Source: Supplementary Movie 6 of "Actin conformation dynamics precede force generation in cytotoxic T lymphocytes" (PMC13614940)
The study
The authors express two fluorescent F-actin probes in primary mouse CD8+ killer T cells (OTI) and use traction force microscopy, in which beads in a soft gel are displaced when a cell exerts force, to compare actin with force during migration and immune synapse formation.

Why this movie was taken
It shows one OTI cell meeting a polyacrylamide gel (stiffness 2.17 kPa) coated with anti-CD3ε, an activating antibody that makes the gel an artificial target. No inhibitor is mentioned. Left panel: the cell, with eGFP-utrnWT in yellow and mApple-utrnLAM in magenta, wild-type and mutant versions of the utrophin actin-binding domain, used together to report differences in F-actin conformation. Right panel: far-red 0.2 µm beads in the gel (cyan), drift-corrected, shown separately so bead movement can be seen. Single confocal slice at the gel surface, 10 s between frames; clock in mm:ss, 00:00 to 13:10. Scale bar 5 µm.

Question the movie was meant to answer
Where is each actin probe found at the contact with the gel, does this change over time, and do the beads move, and if so when and in which direction?

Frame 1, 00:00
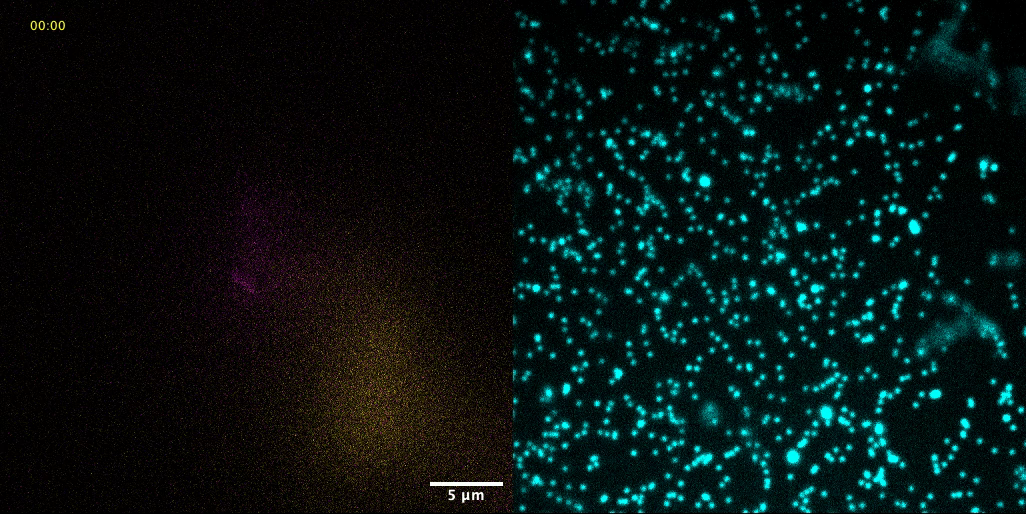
A killer T cell is arriving at an artificial target. Normally its T cell receptor, signalling through CD3, recognises peptide–MHC on a target cell. Here anti-CD3ε fixed to a soft gel engages CD3 directly, with no peptide–MHC needed. In T cells generally, this signalling drives Arp2/3-dependent actin assembly, so the cell spreads into an immune synapse, while retrograde actin flow and myosin II can pull on the bound receptors. Beads in the gel would record such pulling as displacement, and the two utrophin probes, which differ in how they bind actin, may report whether filament conformation varies across the contact.

The cell has barely touched the gel. Both probes are mostly dim haze in the slice at the gel surface, so most of the cell probably still lies above it. Only a small streak of utrnLAM, a micron or two long, is sharp enough to suggest a first F-actin-rich protrusion at the surface. The broad utrnWT haze is centred several microns away, so the cell already looks polarised, perhaps with utrnLAM toward a migratory front and utrnWT toward the rear, though tilt or a second cell above could contribute. The beads give the starting positions; one frame cannot show force.

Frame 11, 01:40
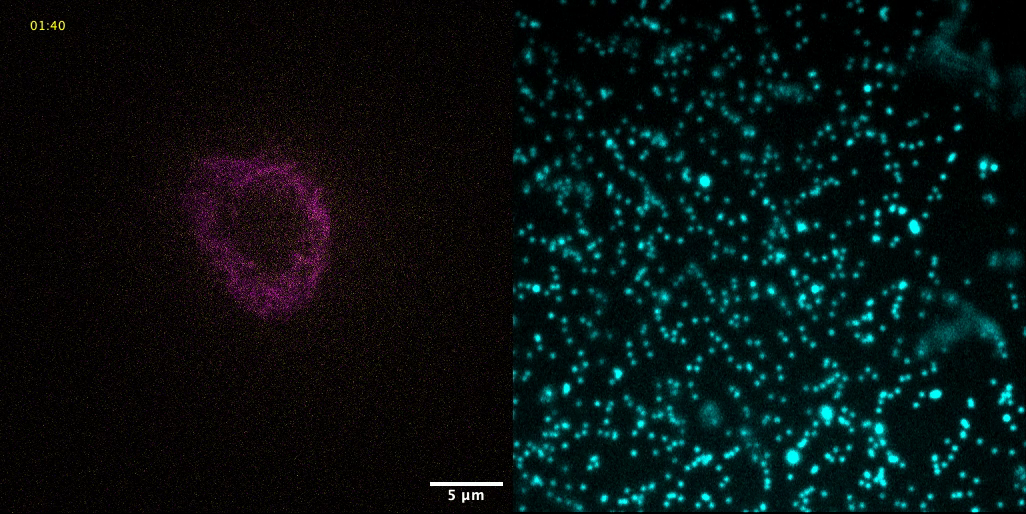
The T cell has switched from searching to spreading and is building an early immune synapse. Until 00:50 its front only probed the gel with small, shifting utrnLAM-marked protrusions, while a compact, two-lobed utrnWT-rich region, probably the uropod, touched the surface and drew closer to the front. Then the contact spread abruptly to a disc about 8 µm across by 01:10 and a ring about 10 µm across by 01:20, as CD3 signalling probably drove branched actin assembly outward on all sides.

As the ring formed, the utrnWT region blurred and faded from the slice. That fits a uropod lifting and being drawn in as migratory polarity is lost, which makes one polarised cell more likely than two. By 01:40 F-actin is concentrated in an uneven, angular rim around a cleared centre; in other killer T cells, such clearing accompanies granule delivery. Beads show no clear displacement, so spreading has outpaced any detectable traction.

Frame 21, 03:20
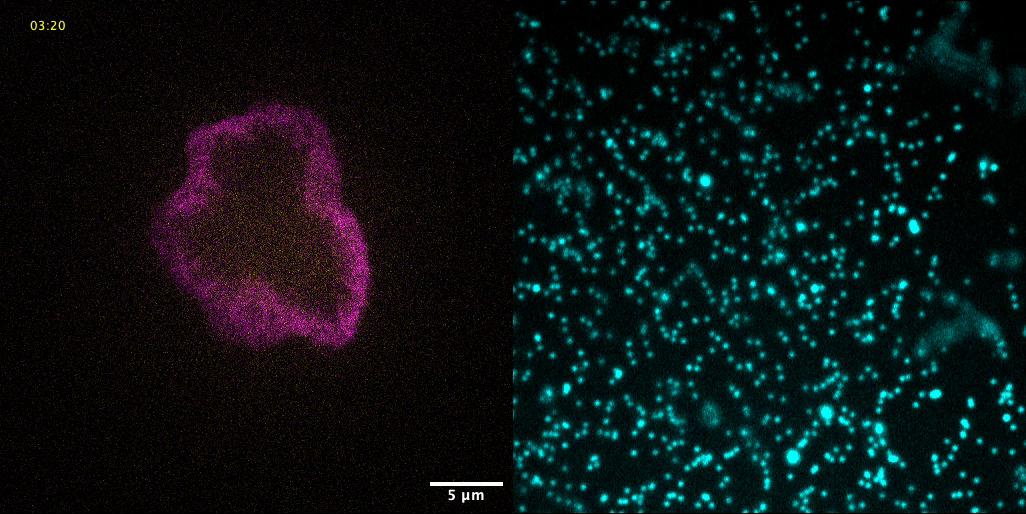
The T cell is still spreading its synapse, now through local protrusions that take turns around the edge rather than one even wave. The contact grows from about 10 × 11 µm to roughly 15 × 17 µm. One flank stays notched at 02:00–02:10 while lobes advance on either side. That notch largely fills by 02:50, an indentation forms on the opposite flank, and by 03:20 a new lobe pushes out near the old notch. Probably CD3 engagement at each newly touched patch of gel triggers branched assembly there, while neighbouring edge stalls.

UtrnLAM stays in a continuous band about 2–3 µm wide, brightest along one flank at 03:20, so F-actin advances with the edge as the cleared centre enlarges. The faint utrnWT haze strengthens inside this ring, which could mean a different actin population or simply unbound probe and cell body just above the slice. The cell is only just starting to pull: by 03:20 beads under the contact have moved toward its centre by about 0.02 µm on average, near the limit of what can be measured, and by about 0.04 µm beside the new indentation. Spreading therefore comes first and traction follows.

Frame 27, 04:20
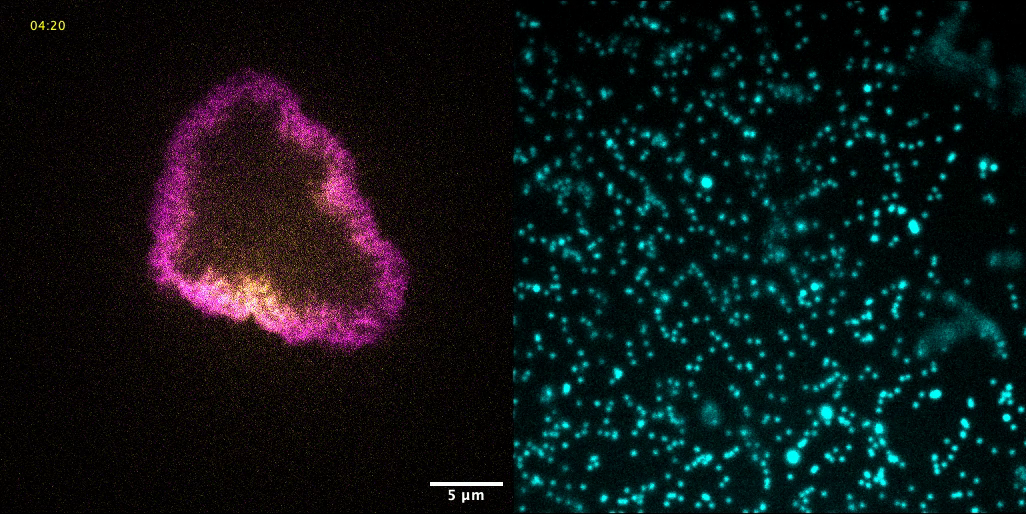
The synapse now seems to be dividing into edge that advances and edge that stalls or withdraws, and utrnWT joins the F-actin where advance stops. One flank carried a broad utrnLAM bulge. UtrnWT appeared along its inner side at about 03:40–03:50, then strengthened and extended through the band as the bulge's tip drew back after 03:50, leaving a flattened margin by 04:20. A weaker utrnWT patch forms at the indentation on the opposite flank. Meanwhile, utrnLAM-dominated lobes carry the corners outward to about 18 × 19 µm, and the notch deepest at 03:40 fills.

This sharp, textured utrnWT signal makes unbound probe an unlikely explanation within the rim, though it may still explain the central haze. UtrnLAM also brightens, so denser actin could contribute. The cell has now begun to pull on the gel: by 04:20 nearly all beads under the contact have moved toward its centre, by about 0.08 µm on average and up to 0.15 µm, from every side. Filaments behind the stalled edge may thus be older or under tension, although purified myosin fragments shorten the binding of both probes (PMC7688639), so myosin alone need not favour utrnWT. Beads under the cleared centre also begin to blur from about 03:30, a first hint that the gel moves vertically there.

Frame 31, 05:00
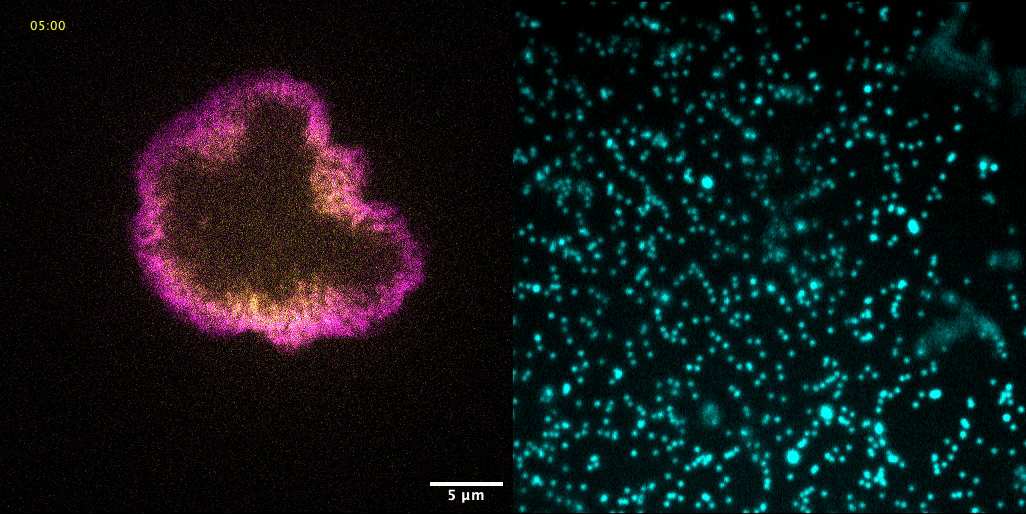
The T cell is still widening its synapse, and stalled edge can restart by building fresh F-actin in front of the old. A lobe swells from the flank opposite the indentation, and by 04:50 it has left a notch between itself and the neighbouring lobe. At 05:00 a wide utrnLAM-dominated sheet spans that notch, while a utrnWT-containing patch sits along its inner side, close to where the notched rim had been. The flattened margin also re-advances by roughly 2 µm, leaving utrnWT mainly on its inner side, where the actin looks radially streaked. The contact is now about 20 × 19 µm.

So the earlier division into advancing and stalled edge was temporary. The layering favours utrnWT marking older actin that persists or flows inward behind new, probably Arp2/3-built network, though tension remains possible. At the persistent indentation, the utrnWT-rich band thickens to about 3 µm and a small bump pushes out beside it. The edge advances while the gel beneath is drawn the other way: beads under the contact have now moved about 0.14 µm toward its centre on average, and some by 0.25 µm. At other T cell synapses, inward actin flow pushed by edge assembly and myosin contraction both contribute (PMC4779853), so growth and pulling can run together.

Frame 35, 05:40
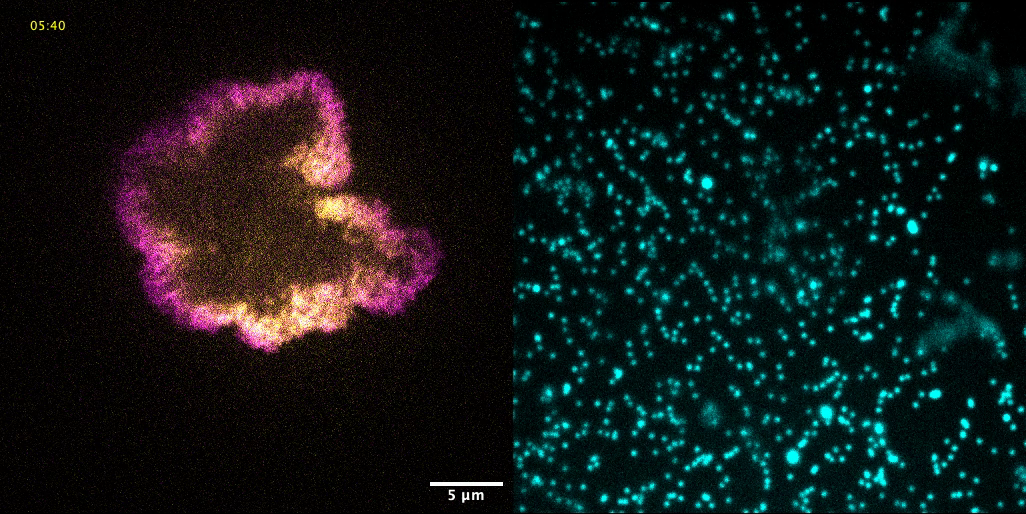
The T cell's synapse edge is now splitting more sharply into growing lobes and stalled or folding rim. From 05:20 the persistent indentation sharpens into a narrow cleft, its apex moving some 2–3 µm inward until the F-actin ring looks almost interrupted by 05:40. UtrnWT is strongest on the cleft's two inner tips. Meanwhile the opposite flank pushes out a broad utrnLAM-dominated lobe, so the contact is now about 22 µm across its longest axis.

The flattened margin was smooth and edged with utrnLAM at 05:10. It then becomes jagged, the rim between it and the neighbouring lobe draws back, and utrnWT fills most of the band's thickness by 05:40. This fits older actin compacting where new assembly in front slows. Age alone may not explain so rapid a gain, so myosin-driven contraction could contribute, folding the cleft and condensing the margin. The gel is being pulled harder meanwhile: beads have moved about 0.17 µm toward the centre on average, most under the lobe beside the cleft (0.20 µm) and least at the cleft itself (0.10 µm). The inward pull is thus well coupled to the gel, except where the edge has withdrawn from it.

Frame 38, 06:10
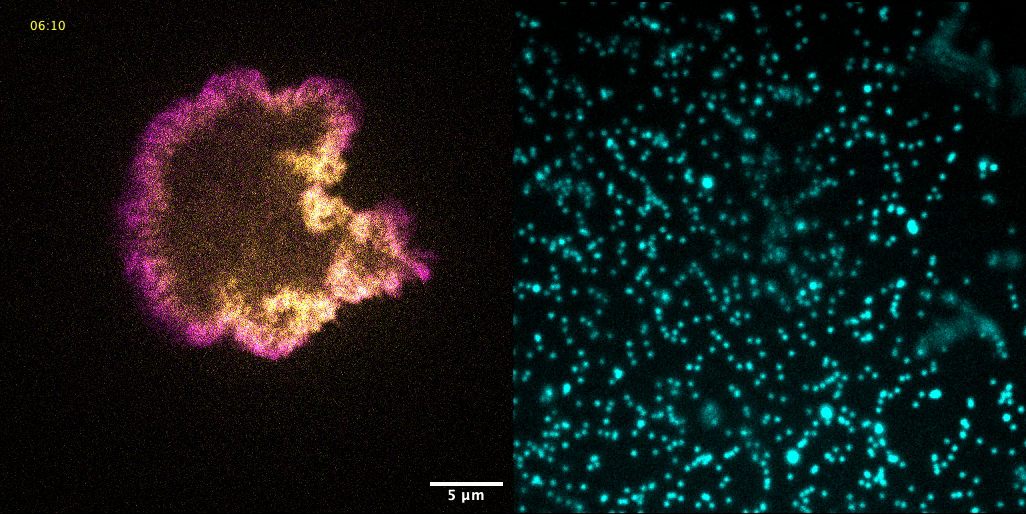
The synapse has stopped gaining width and is becoming two-sided. The flank opposite the cleft smooths into a continuous arc dominated by utrnLAM, where branched assembly probably continues, while the cleft side folds and condenses. The lobe beside the cleft loses area: by 06:00 a utrnWT-containing band crosses its base, enclosing a small clear pocket, and by 06:10 the lobe has shrunk around it, leaving a short utrnLAM-bright spike at its tip. The cleft opens wider, and its utrnWT-rich tips move about 1 µm inward and draw together until they almost meet.

At the formerly flattened margin, utrnWT curls inward into loops, yet the outermost utrnLAM edge edges outward again, consistent with older actin moving inward behind new network. Loops and pockets look more like a sheet buckling or collapsing than ageing alone, so contraction gains some support. Bead displacement holds at about 0.17 µm toward the centre, so this folding adds little pull to a gel already drawn in. The pull is equally strong under the utrnLAM-rich arc and under the condensing lobe, so neither probe by itself marks where force reaches the gel.

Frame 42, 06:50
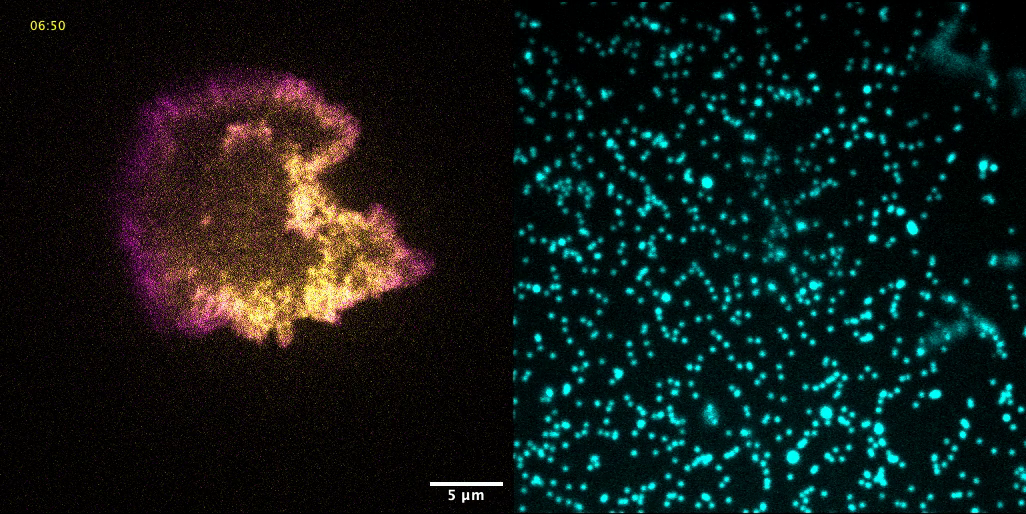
The synapse is repairing its edge on one side and condensing actin on the other. A notch in the utrnLAM-rich arc deepens at 06:20, then new network bridges it by 06:40. The old rim moves about 1 µm inward and remains as a detached fragment, 2–3 µm behind the new edge, at 06:50. This is the clearest sign yet that old actin is left behind or carried inward as assembly restarts ahead. The fragment carries both probes, so age alone does not make actin strongly utrnWT-rich.

On the cleft side, the two tips join by 06:20 into one utrnWT-rich band. UtrnWT then fills the neighbouring lobe's pocket and dominates the ragged margin, probably through compaction or filament rearrangement. The far arc's utrnLAM dims and blurs at 06:50, but beads across the field sharpen in the same frame, so the focus has probably dropped into the gel. Beads under the centre, heavily blurred until then, regain the most sharpness, which suggests the cell has pressed the gel downward there. Sideways pull also rises, to about 0.19 µm toward the centre, alongside the condensation.

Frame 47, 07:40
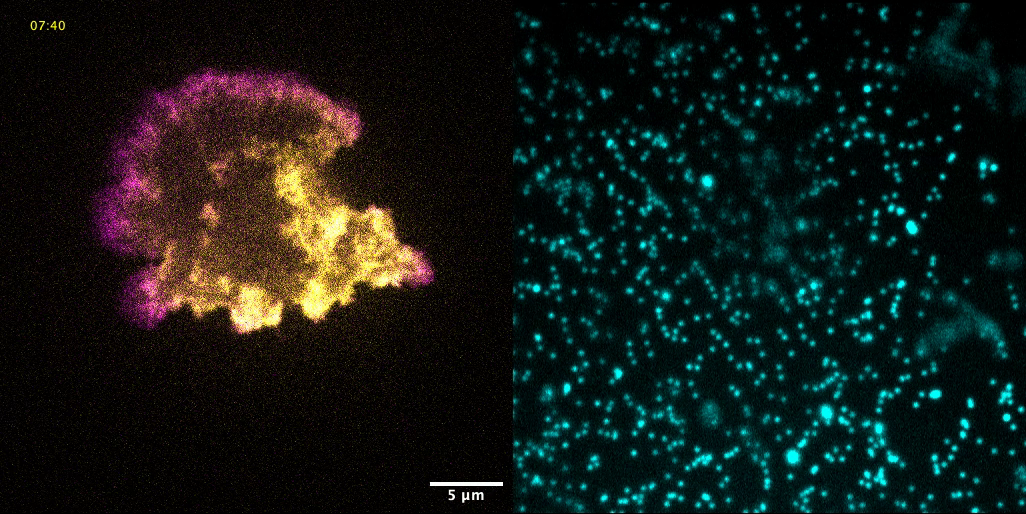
The synapse is now persistently two-sided: one half keeps rebuilding its edge, while the other condenses. The far arc buckles inward at 07:00, forming a notch about 2–3 µm deep by 07:10. New utrnLAM-rich network then closes it from 07:20, leaving a nearly continuous arc by 07:40. Its recovery shows that the earlier dimming was not lasting collapse. A second notch opens at the arc's end by 07:30, isolating a utrnLAM-rich lobe, while small F-actin fragments remain inside the rim, as after the previous repair.

On the cleft side, utrnWT now fills almost the whole lobe, sparing its tip, and the adjoining margin breaks into dense clumps separated by small indentations. This fits contractile compaction with little new assembly ahead, though filament ageing could also contribute.

Traction peaks here. At 07:10 beads under the contact lie about 0.21 µm nearer its centre than at the start, some by 0.38 µm, before easing to 0.19 µm by 07:40. Beads beneath the centre are blurriest at the same time, so inward pulling and the probable downward pressing are greatest together.

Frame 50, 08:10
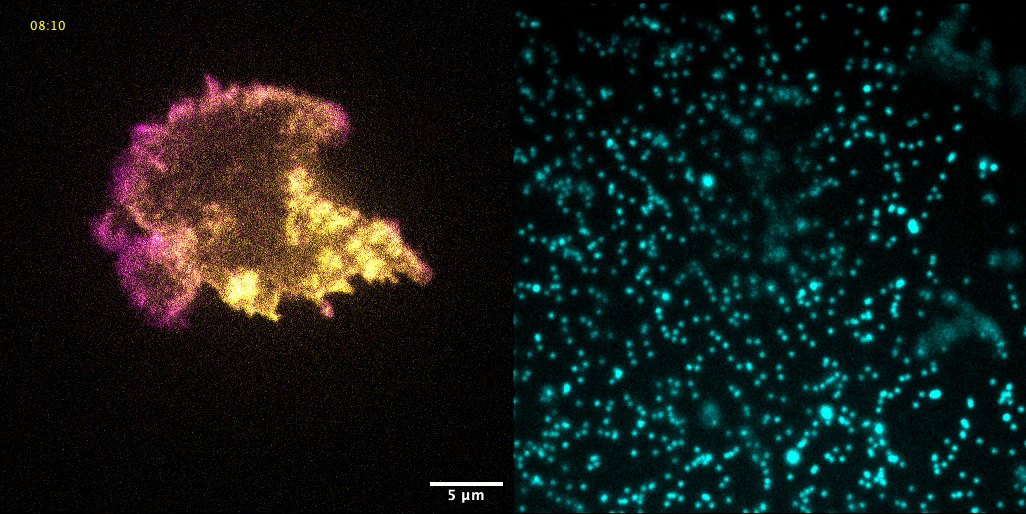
The synapse is still closing gaps at its edge, but its far arc is starting to take on features of the condensed side. The notch beside the isolated lobe deepens at 07:50–08:00, while F-actin carrying both probes gathers inside it as a bar about 3 µm long. By 08:10, a utrnLAM-rich sheet spans most of the notch, leaving a small pocket, and the bar has largely dispersed. Actin left behind by repair may therefore be dismantled within tens of seconds, probably recycling subunits for new assembly, though it could also have lifted out of the slice.

The arc's broad utrnLAM band steps inward from 08:00 and becomes thinner, spiky and more mixed with utrnWT, suggesting that branched assembly is weakening there. On the cleft side, the utrnWT-filled lobe narrows to a wedge and the ragged margin partly withdraws, as contraction would produce.

The pull on the gel eases slightly as the edge draws in: beads remain displaced toward the centre, but by about 0.16 µm at 08:10 against 0.19 µm at 08:00. The loss is clearest under the withdrawing margin and the cleft, while the gel under the far arc stays as strongly displaced, so weakening utrnLAM there has not yet released it.

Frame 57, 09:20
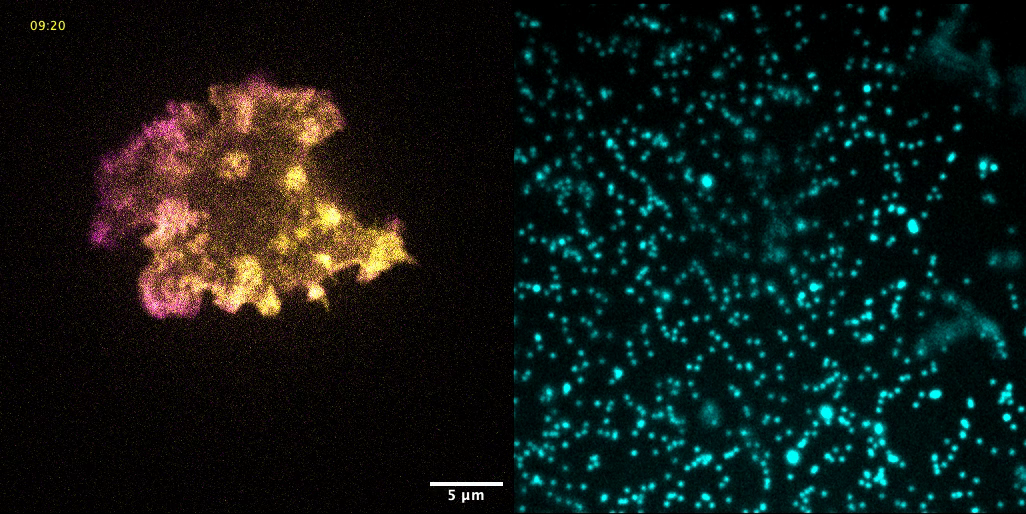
The condensed side of the synapse is now breaking into discrete F-actin foci instead of compacting further. From 08:20 to 08:40 the utrnWT-filled wedge separates into clumps 1–2 µm wide with dim gaps between them. These thin by 09:20 as the wedge tip withdraws about 1 µm, so disassembly probably now outpaces compaction there.

A focus carrying both probes appears in the cleared centre at 08:20 and widens into a ring about 2 µm across with a dim core by 09:10. Its distance from the rim suggests local assembly, perhaps around a podosome-like protrusion or an endocytic cup; one slice cannot distinguish these. At B cell synapses, central actin patches push on the gel vertically (PMC6599028), but here the central bead blur predates this ring.

The far arc splits at 08:30–08:40, but a broad utrnLAM-dominated sheet re-forms by 09:20, so its weakening was temporary. Traction outlasts the fragmentation: beads are still about 0.17 µm nearer the centre at 08:40 and 0.15 µm at 09:20. The displacement shrinks mainly beneath the condensed side's margin and stays large under the arc.

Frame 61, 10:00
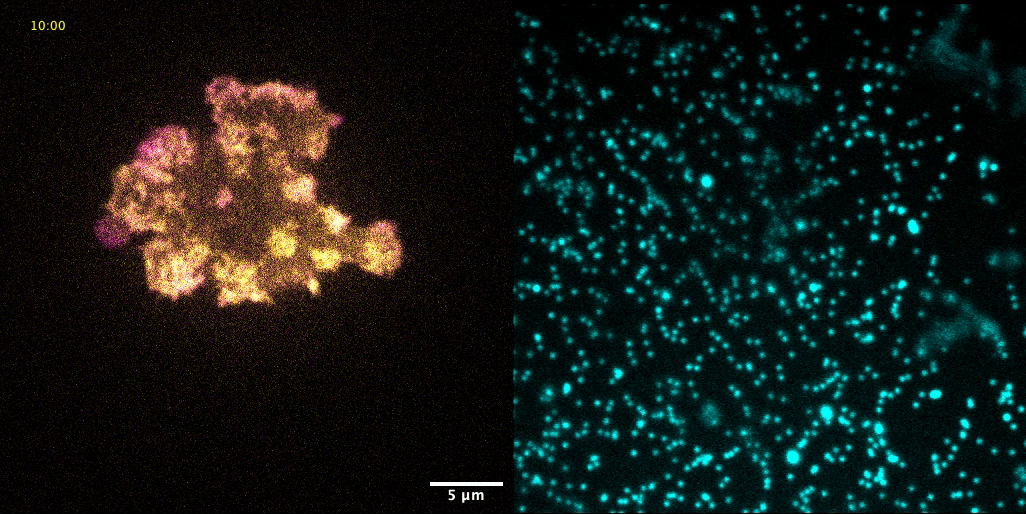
The synapse is now breaking its continuous edge into separate lobes on both sides. The far arc's utrnLAM-rich sheet draws inward from 09:30 and gains proportionally more utrnWT. By 10:00 it has become textured lobes divided by clefts, the deepest reaching several microns toward the cleared centre. Assembly probably weakens unevenly while older actin condenses. The 09:20 recovery was therefore brief. One smooth, rounded, utrnLAM-dominated bulge persists at the arc's edge, but dims by 10:00; it may be a bleb-like protrusion or a local patch of new network.

The central ring shrinks to a compact focus by 09:50, then can no longer be distinguished at that site, so it was transient. Closure fits a cup, but podosome-like disassembly remains possible. On the condensed side, scattered patches consolidate into a round, utrnWT-rich focus, and the wedge tip rounds up and withdraws about 1 µm. The gel partly springs back as the edge fragments: bead displacement toward the centre falls from 0.15 to about 0.12 µm. It persists mainly under the lobes and is least beneath the withdrawn margin, so each remaining lobe probably still holds and pulls its own patch of gel.

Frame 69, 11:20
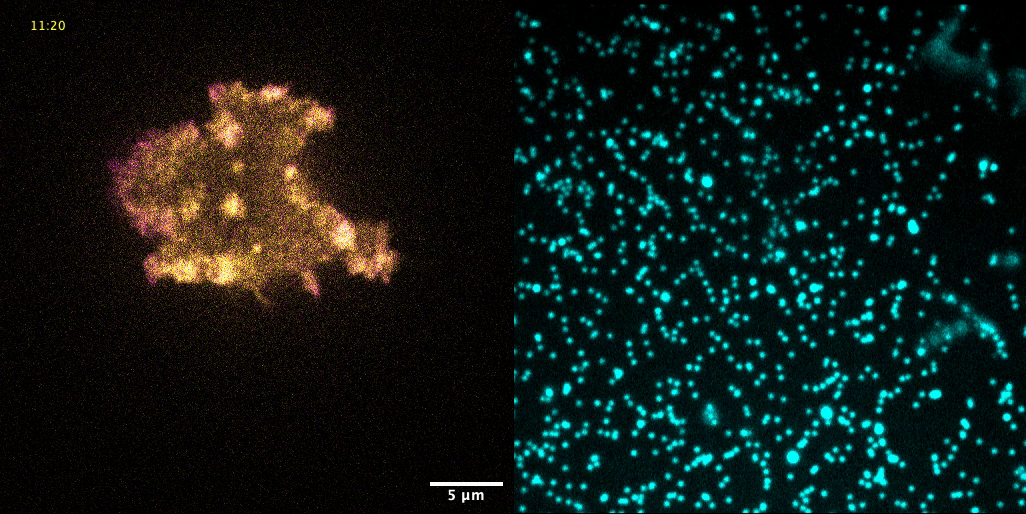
The synapse edge is cycling between condensation and regrowth rather than simply collapsing. From 10:00 to 10:40, the most fragmented lobe of the far arc draws inward and becomes utrnWT-rich, while the rounded bulge disappears. A utrnLAM-dominated sheet then emerges from its edge at 10:50 and spreads 1–2 µm outward by 11:20, leaving utrnWT foci behind. This again fits new, probably Arp2/3-built network ahead of older actin. The neighbouring lobe does the reverse: its utrnLAM-rich corner extends until 10:50, then shrinks.

On the condensed side, separate lobes merge by 10:30 into a straight utrnWT-rich band. A thin projection beside it may be a retraction fibre. Another central focus widens at 10:10 and fades by 10:30, while a new one is compact by 11:00, so some of these structures turn over within tens of seconds.

From 11:00 to 11:20 beads sharpen across the whole field as F-actin dims, as when the focus drops into the gel, so the dimming is not actin loss. Beads under the centre, blurred before, now look almost as sharp as those outside, which again suggests they had been pressed deeper. Sideways pull continues, with beads about 0.11 µm nearer the centre at 11:20.

